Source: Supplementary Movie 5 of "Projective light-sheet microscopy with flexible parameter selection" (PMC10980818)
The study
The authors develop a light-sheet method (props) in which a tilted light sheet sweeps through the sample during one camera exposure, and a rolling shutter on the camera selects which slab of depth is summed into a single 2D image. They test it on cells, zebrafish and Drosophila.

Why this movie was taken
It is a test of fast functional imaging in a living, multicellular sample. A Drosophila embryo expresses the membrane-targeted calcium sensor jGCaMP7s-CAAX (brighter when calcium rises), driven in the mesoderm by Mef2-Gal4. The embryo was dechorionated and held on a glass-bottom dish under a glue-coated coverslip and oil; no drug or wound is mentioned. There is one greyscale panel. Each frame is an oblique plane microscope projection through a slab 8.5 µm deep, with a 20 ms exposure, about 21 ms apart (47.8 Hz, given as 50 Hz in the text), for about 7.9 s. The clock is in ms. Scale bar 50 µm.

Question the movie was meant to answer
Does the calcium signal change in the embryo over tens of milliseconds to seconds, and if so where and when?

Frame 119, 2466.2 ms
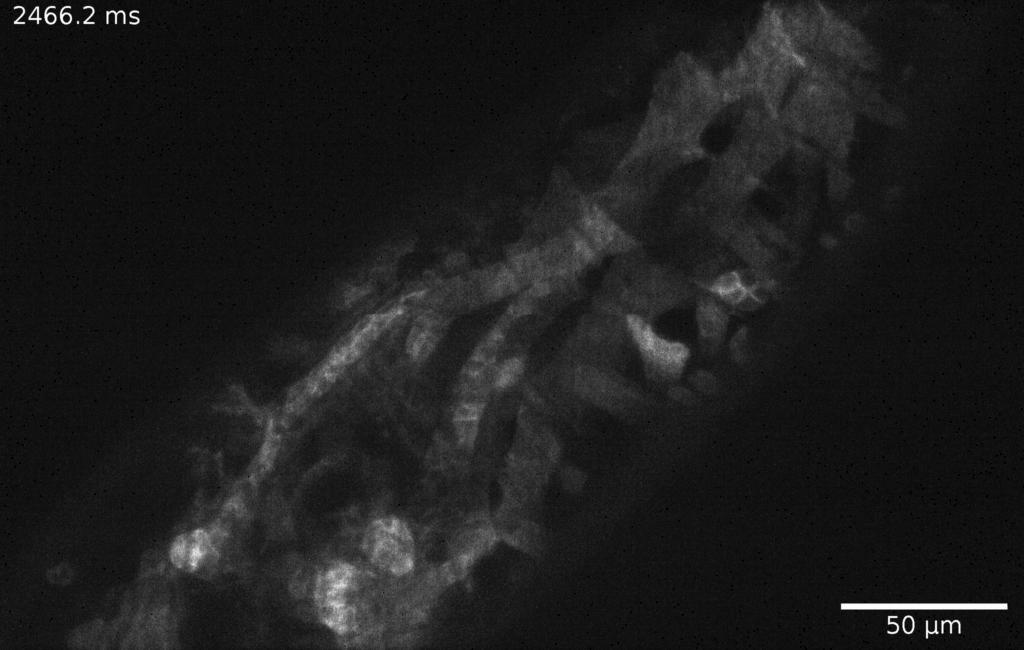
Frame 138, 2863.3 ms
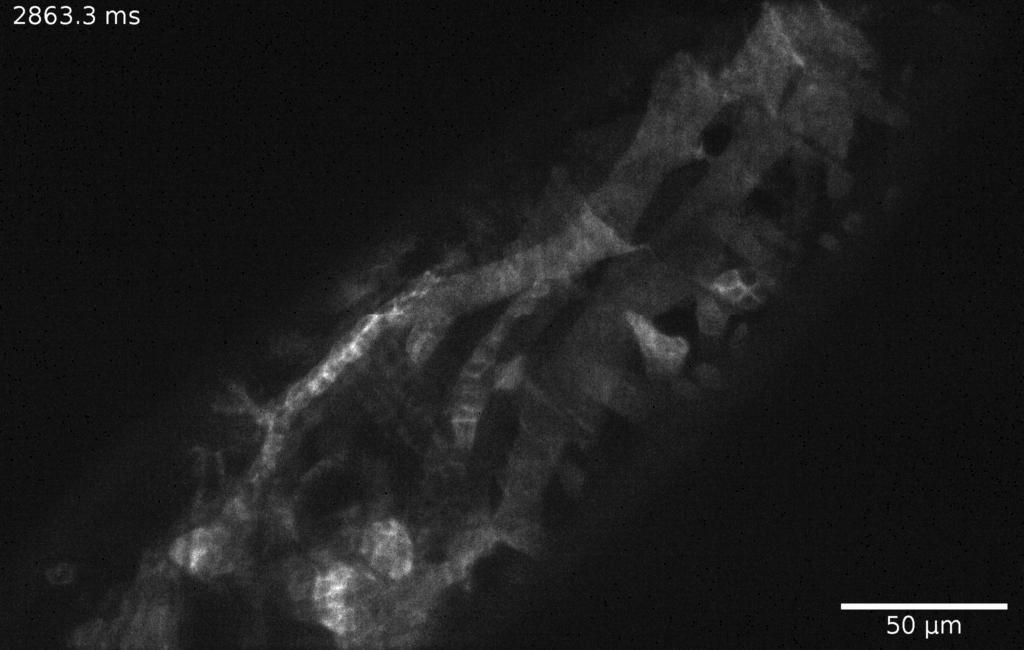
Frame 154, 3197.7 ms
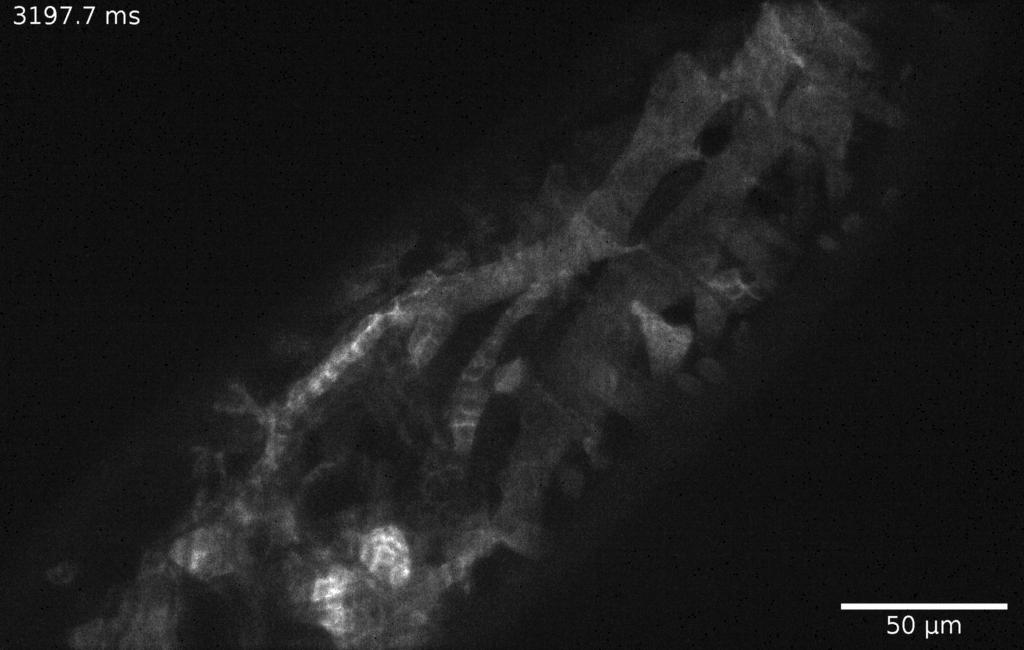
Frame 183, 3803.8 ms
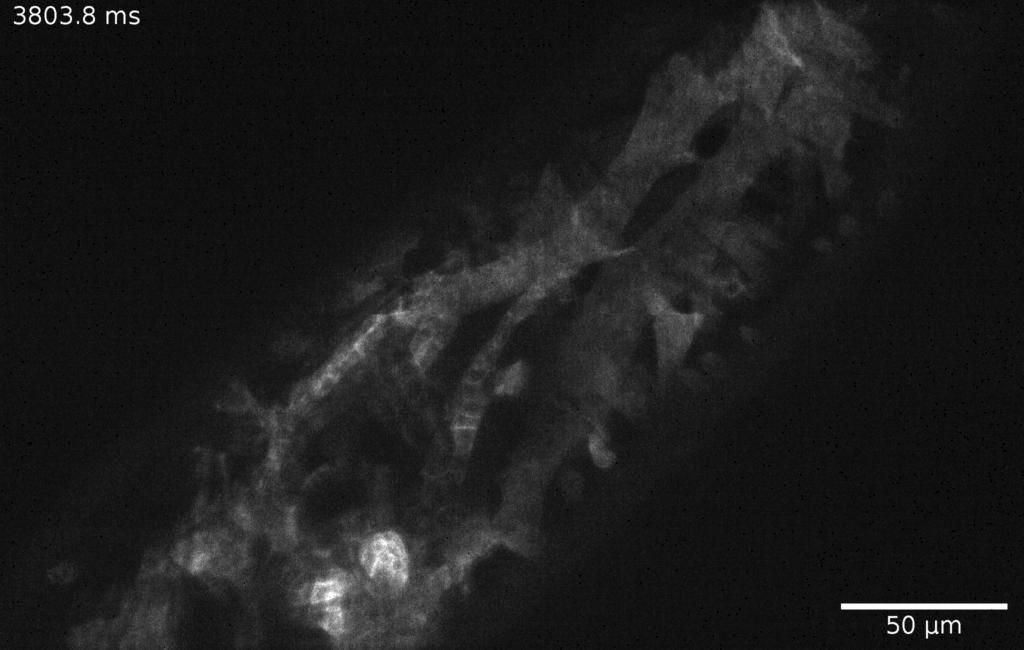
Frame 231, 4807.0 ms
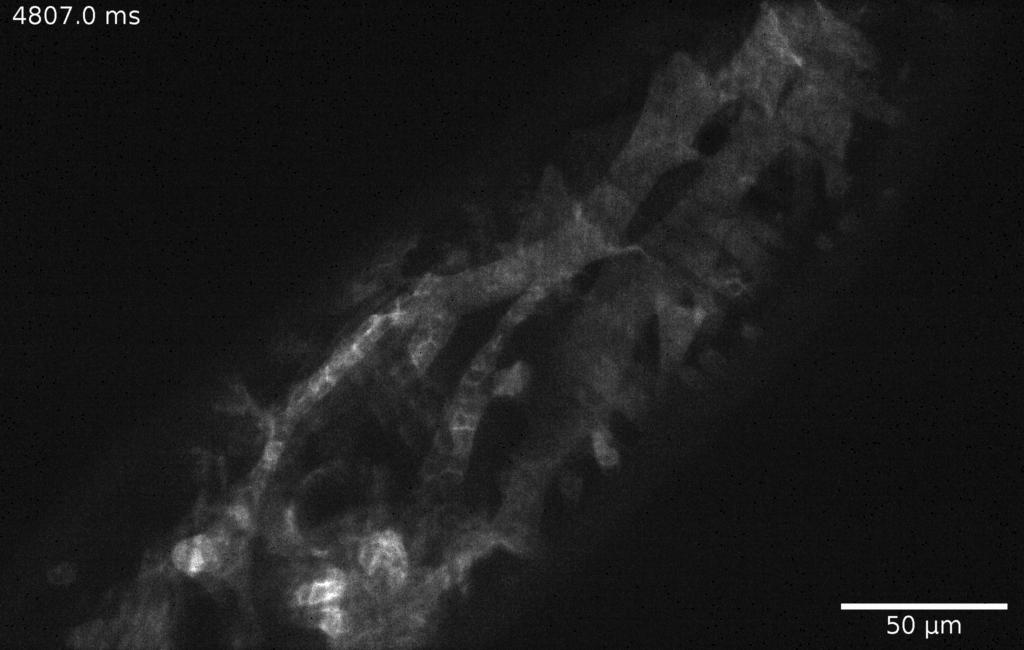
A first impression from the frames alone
The first relay step keeps its delay while the second goes from short and weak to long and strong. Frames and note measurements: the tip unit leads the strip middle by about 0.28 s and 0.27 s in two cycles. The sheet segment follows the middle by about 0.24 s with a weak rise in cycle one. In cycle two it waits about 1.1 s, dims and lengthens first, then gives its strongest rise. Established: late embryos produce incomplete segmental waves under motor drive, and coupled muscle can also relay activity. Inference: the third unit may have been refractory after its weak event and then fired from its own trigger, or its link may be gated (stretch, inhibition, an immature junction). A single fixed-speed wave would not give this pattern.

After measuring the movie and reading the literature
Third muscle block follows once, then lags
In one fly embryo a strip of muscle lit up about 0.27 s after its neighbour in both of two cycles, while the next block followed 0.24 s later once and about 1.1 s later the second time, which fits the known patchy muscle activity of late embryos and is too few cycles to show that the second link changed.

Along one flank of this embryo three muscle blocks lie end to end: a tip, a beaded strip and a broad sheet. Each brightens nearly as a whole rather than by a front creeping along it.

What first needs saying is what could not be tested. The movie has two cycles in one embryo, no calcium-independent marker, no staging and no nerve silencing, so the cause of any delay is open. And a control I ran last went against my own earlier argument. I had taken four small steps in the sheet as independent firing. In 30 sheet-shaped outlines placed elsewhere on the tissue, 13 to 22 showed steps as fast, so those steps prove nothing.

The first reader's timings hold. With outlines carried along by the tissue, the tip leads the strip by 0.27 and 0.29 s, in 2 of 2 cycles. The sheet follows the strip by 0.24 s in cycle one and by about 1.1-1.2 s in cycle two. 

The 'weak then strong' description is half right. For the first 15 frames after onset the two sheet responses are alike (+19.6 and +23.0 area-corrected units). Then the first fades while the second keeps growing, to +13.5 against +36.8 at 80 frames. Shortening of the sheet to 0.65 of its length exaggerates the brightness difference but does not create all of it. The sheet does dim and lengthen before its second response, yet both trends began before the strip fired, so they are not set off by that cycle.

Is the second link gated or refractory? I cannot tell. The sheet had 2.1 s to recover before the second strip event, and it was nearly as long in cycle one as just before its late firing; neither excludes the idea. A chance coincidence in cycle one would occur about 11% of the time (inference from two clear sheet steps).

In a second embryo (Movie 6) one pair of neighbouring blocks rose 1.5 s apart and then together, by untracked windows. Unlike lags therefore are not peculiar to this flank, though that is one pair.

The source paper plots the strip's two events only (Fig. 3a-d) and gives no lag analysis in the passages found. Incomplete waves along the flank of late embryos are already described, as are uncoordinated bursts before full waves. I judge this ordinary patchy embryonic activity, with the second sequence stopping short of the sheet (0.6, inference). A history- or stretch-dependent link gets 0.1. Many cycles, volumetric imaging with a marker, and silenced motor neurons would decide.

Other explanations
(a) Sheet refractory after its cycle-one event, about 0.1. For: fired at 131, not promptly after the middle at 233, then at 286. Against: the middle itself fired again after 114 frames (2.4 s), and the sheet had had 102 frames (2.1 s). I earlier used the small extra steps against this; they failed the control test, so that argument is withdrawn. 
(b) Stretch-, inhibition- or junction-gated link, about 0.1. For: sheet is at its longest (59.7 um) just before frame 286. Against: it was nearly as long (58-59 um) at frames 80-130; lengthening and dimming predate the second cycle. 
(c) Cycle-one closeness is chance between unlinked blocks, about 0.1. With only the two clear sheet steps, about 11% of moments in frames 45-319 would precede one within 0.29 s (arithmetic; the 33% of a check counted the unproven steps and is withdrawn). 
(d) Depth or slab artefact, about 0.1. Likely for frames 40-90 and for the small steps; unlikely for 131 and 286, where the whole block steps, but controls of equal speed exist (5 and 4 of 30).

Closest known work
Nearest: PMC10713690 (opened): late embryos show unilateral twitches and incomplete then complete peristalsis, from flank kymographs of muscle Z-line GFP. Same: sequences along one flank that stop partway. Differs: movement, not calcium; no block-to-block lags given in the passages read. 
PMC3631234 (opened): twitches, then uncoordinated bursts, partial waves, slow complete waves. 
PMC11175612 (opened): myogenic then neurogenic phase, silencing test, and tdTomato correction of GCaMP, the control missing here. 
PMC11965661 (opened): young larval nerve cords often fail to propagate activity. 
PMC3616270 (opened): wave timing varies within one larva. 
Primary papers they cite (Crisp 2008, Pereanu 2007, Zeng 2021) did not come up in searches and were not read. 
Left as new: only the numbers for one embryo (0.27, 0.29, 0.24, about 1.1 s) at 48 Hz.

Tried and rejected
Independent sheet firing at frames 73, 97, 161, 203: rejected as evidence after 30 control outlines (only 0 of 30 controls stepped with the sheet at 203, so that one is local, but its size is common). 'Equal responses': true for the first 15 frames only. Full-resolution flow gave no output; rerun at half size. Fixed windows mislead because the sheet slides and shortens. Sub-thirds of the sheet slip after about frame 300; only the whole-sheet sum is used there. Movie 6 fixed windows used qualitatively; Movie 7 too slow.

